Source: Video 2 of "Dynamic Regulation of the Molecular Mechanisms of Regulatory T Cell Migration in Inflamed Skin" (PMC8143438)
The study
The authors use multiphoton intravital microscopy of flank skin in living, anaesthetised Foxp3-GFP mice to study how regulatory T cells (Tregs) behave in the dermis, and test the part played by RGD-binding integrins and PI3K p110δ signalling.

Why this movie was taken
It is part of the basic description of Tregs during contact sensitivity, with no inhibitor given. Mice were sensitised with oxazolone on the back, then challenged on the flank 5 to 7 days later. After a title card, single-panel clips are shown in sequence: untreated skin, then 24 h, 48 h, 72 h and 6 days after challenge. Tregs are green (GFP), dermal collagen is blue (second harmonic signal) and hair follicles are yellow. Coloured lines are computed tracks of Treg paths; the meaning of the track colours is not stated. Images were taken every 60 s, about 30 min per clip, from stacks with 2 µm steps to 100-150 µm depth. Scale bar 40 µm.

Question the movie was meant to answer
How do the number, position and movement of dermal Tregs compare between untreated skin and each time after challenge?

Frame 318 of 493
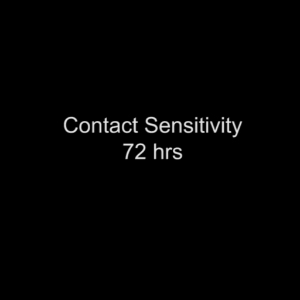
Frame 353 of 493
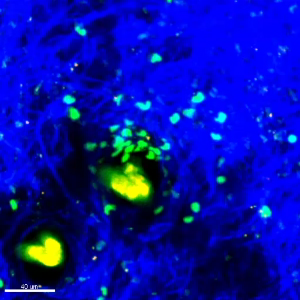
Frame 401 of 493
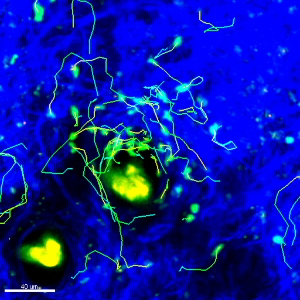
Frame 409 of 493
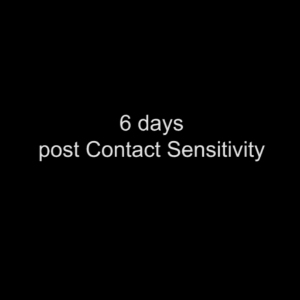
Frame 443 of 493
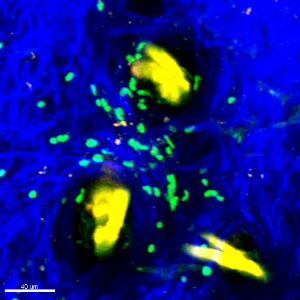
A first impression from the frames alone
A one-sided Treg patch rearranges into an arc along one follicle, while the next follicle stays nearly free of Tregs. Seen: about a dozen Tregs start packed on one side of one follicle. Over the clip they form a stretched arc along the sheath, many staying close while others arrive or leave. The neighbouring follicle gathers almost none. A uniform follicle-derived attractant would not predict this. Inference: the niche may be defined by a local cell cluster or chemokine source on one side, with the sheath acting as a curved track. A difference in imaged level along each follicle could also produce it.

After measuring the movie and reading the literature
Treg patch stays on one side of follicle
In one field of allergen-challenged mouse skin, regulatory T cells stayed crowded on one side of one hair follicle for about half an hour while a few moved around its flanks, and a second follicle about 85 µm away had few of them; this paper and an earlier one already describe such clusters.

The claim that fails first: a lasting rearrangement of the patch into an arc is not shown. Near the hair, the share of Treg signal on the upper side rises to 81%, falls to 29% and returns to about half; with slow fluctuation allowed for, the trend has p=0.28. Cause cannot be tested at all: no cell, vessel or chemokine marker, no depth information and no blockade.

What is seen, in one pair of follicles in one recording, is this. Three days after oxazolone challenge, Tregs crowd on the upper side of one follicle and stay there. About 80% of the cells within 50 µm lie in the upper half, never under 67%, and the bias is significant in 19-26 of 28 images depending on settings; these images are not independent. If merged blobs are counted as single objects the bias is not significant (0 of 3 images), since the packed patch collapses into few objects. The second follicle has a median of 3-4 cells against 15-20. Some cells travel down both flanks after about 13 min, and those nearest the sheath lie along it: 12 of 13 object chains, matched by none of 162 overlapping random centres. Collagen and follicles hold still, so focus or drift is not the reason.

The best account is a known kind of perifollicular cluster with cells exchanging through it, the sheath acting as a wall. That is inference. The second follicle may simply be seen at another depth, since such clusters favour the isthmus. At 6 days the patches of two follicles face each other, which suits a shared local site. Elsewhere in the paper's movies one-sided patches are found in 3 of 12 to 6 of 16 follicles depending on the method, so I do not call it general.

The authors circle this same patch in Figure 1A and write that clusters are dynamic and that Tregs sometimes go completely round a follicle. Figures 3A and 4A show similar clusters without measuring their side. Collins and colleagues reported CD4 T cells swarming to one side of follicles or circling the shaft, with entry and exit. What is left as new is small: angular numbers, tangential shape and the contrast with one neighbour, for Tregs in contact sensitivity. Full-depth stacks of many follicles with an antigen-presenting cell reporter would be the deciding test.

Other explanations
(a) Depth or tilt: the cluster is at one level and the second follicle is seen at another. For: rendered view with no depth shown; clusters favour the isthmus (PMC4866325); both dark discs at 72 h are centred a few px above the hair, the side of the patch. Patches in the Video 4 isotype panels point a similar way (304-344°), but only 1 of 5 of those was significant there, and the one retested in a check pointed to 38° (p=0.38), so this support is weak. Against: stacks of 100-150 µm by Methods; opposed patches at 6 d. About 45% to contribute, most of all to the sparse neighbour; not exclusive with the main account.
(b) Focus shift or drift makes the arc: collagen and follicles stay still; under 5%.
(c) Uniform follicle attractant with chance placement: the steady one-sidedness argues against it, but images of one clip are not independent, and follicles may differ in signal output; PMC12871648 shows Cxcl12 in upper follicle keratinocytes and Cxcr4-dependent Treg accumulation. About 15%.
(d) Random wandering in a crowded patch explains the arc with no sheath guidance: fits the non-significant trend; against it, tangential shape in 12 of 13 chains. About 30% for the time change.
(e) Halo, threshold or gain artefact: one-sidedness holds at four settings with halo excluded; under 5%.

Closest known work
Nearest: PMC4866325 (Collins 2016, opened passages): CD4 T cells beside hair follicles 'either swarming to one side or they completely migrated around the follicular shaft', with cells entering and leaving; clusters at the isthmus with APCs. Same: one-sided swarm, circling, flux. Differs: HSV-specific CD4 T cells after infection, not Tregs in contact sensitivity; no angular measure or neighbour comparison in the passages read.
PMC8143438 (source, opened): same field, same patch circled, dynamic clusters, circling Tregs.
PMC12871648 (opened passages): Cxcr4-Cxcl12 draws Tregs to follicle epithelium; no live one-sided clusters in the passages read.
PMC8515907 (abstract only): leukocyte clusters in contact hypersensitivity.
Left as new: angular numbers for Tregs, the tangential shape next to the sheath, and the contrast with one neighbour, all from 1 recording.

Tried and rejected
The first annulus count included static halo, gave follicle 2 false signal and showed no change in R for follicle 1 (rho -0.06, p=0.75). The first asymmetry test missed the visible 72 h patch (p=0.71); the object-unit test also misses it, so negatives from these two do not count. The area-weighted test treats parts of a merged blob as independent and may overstate significance. The earlier statement that the patch rearranges over time rested on Spearman values without allowing for autocorrelation; it fails when allowed for. Follicle 1's inner ring is not unusually full compared with random rings (rank 0.56), while follicle 2's is emptier than all 300, though much of it is follicle interior. Identity linking inside the packed patch was not trusted, so whether arm cells came from the patch is not proved. Early track overlays may affect counts in Videos 3-5.

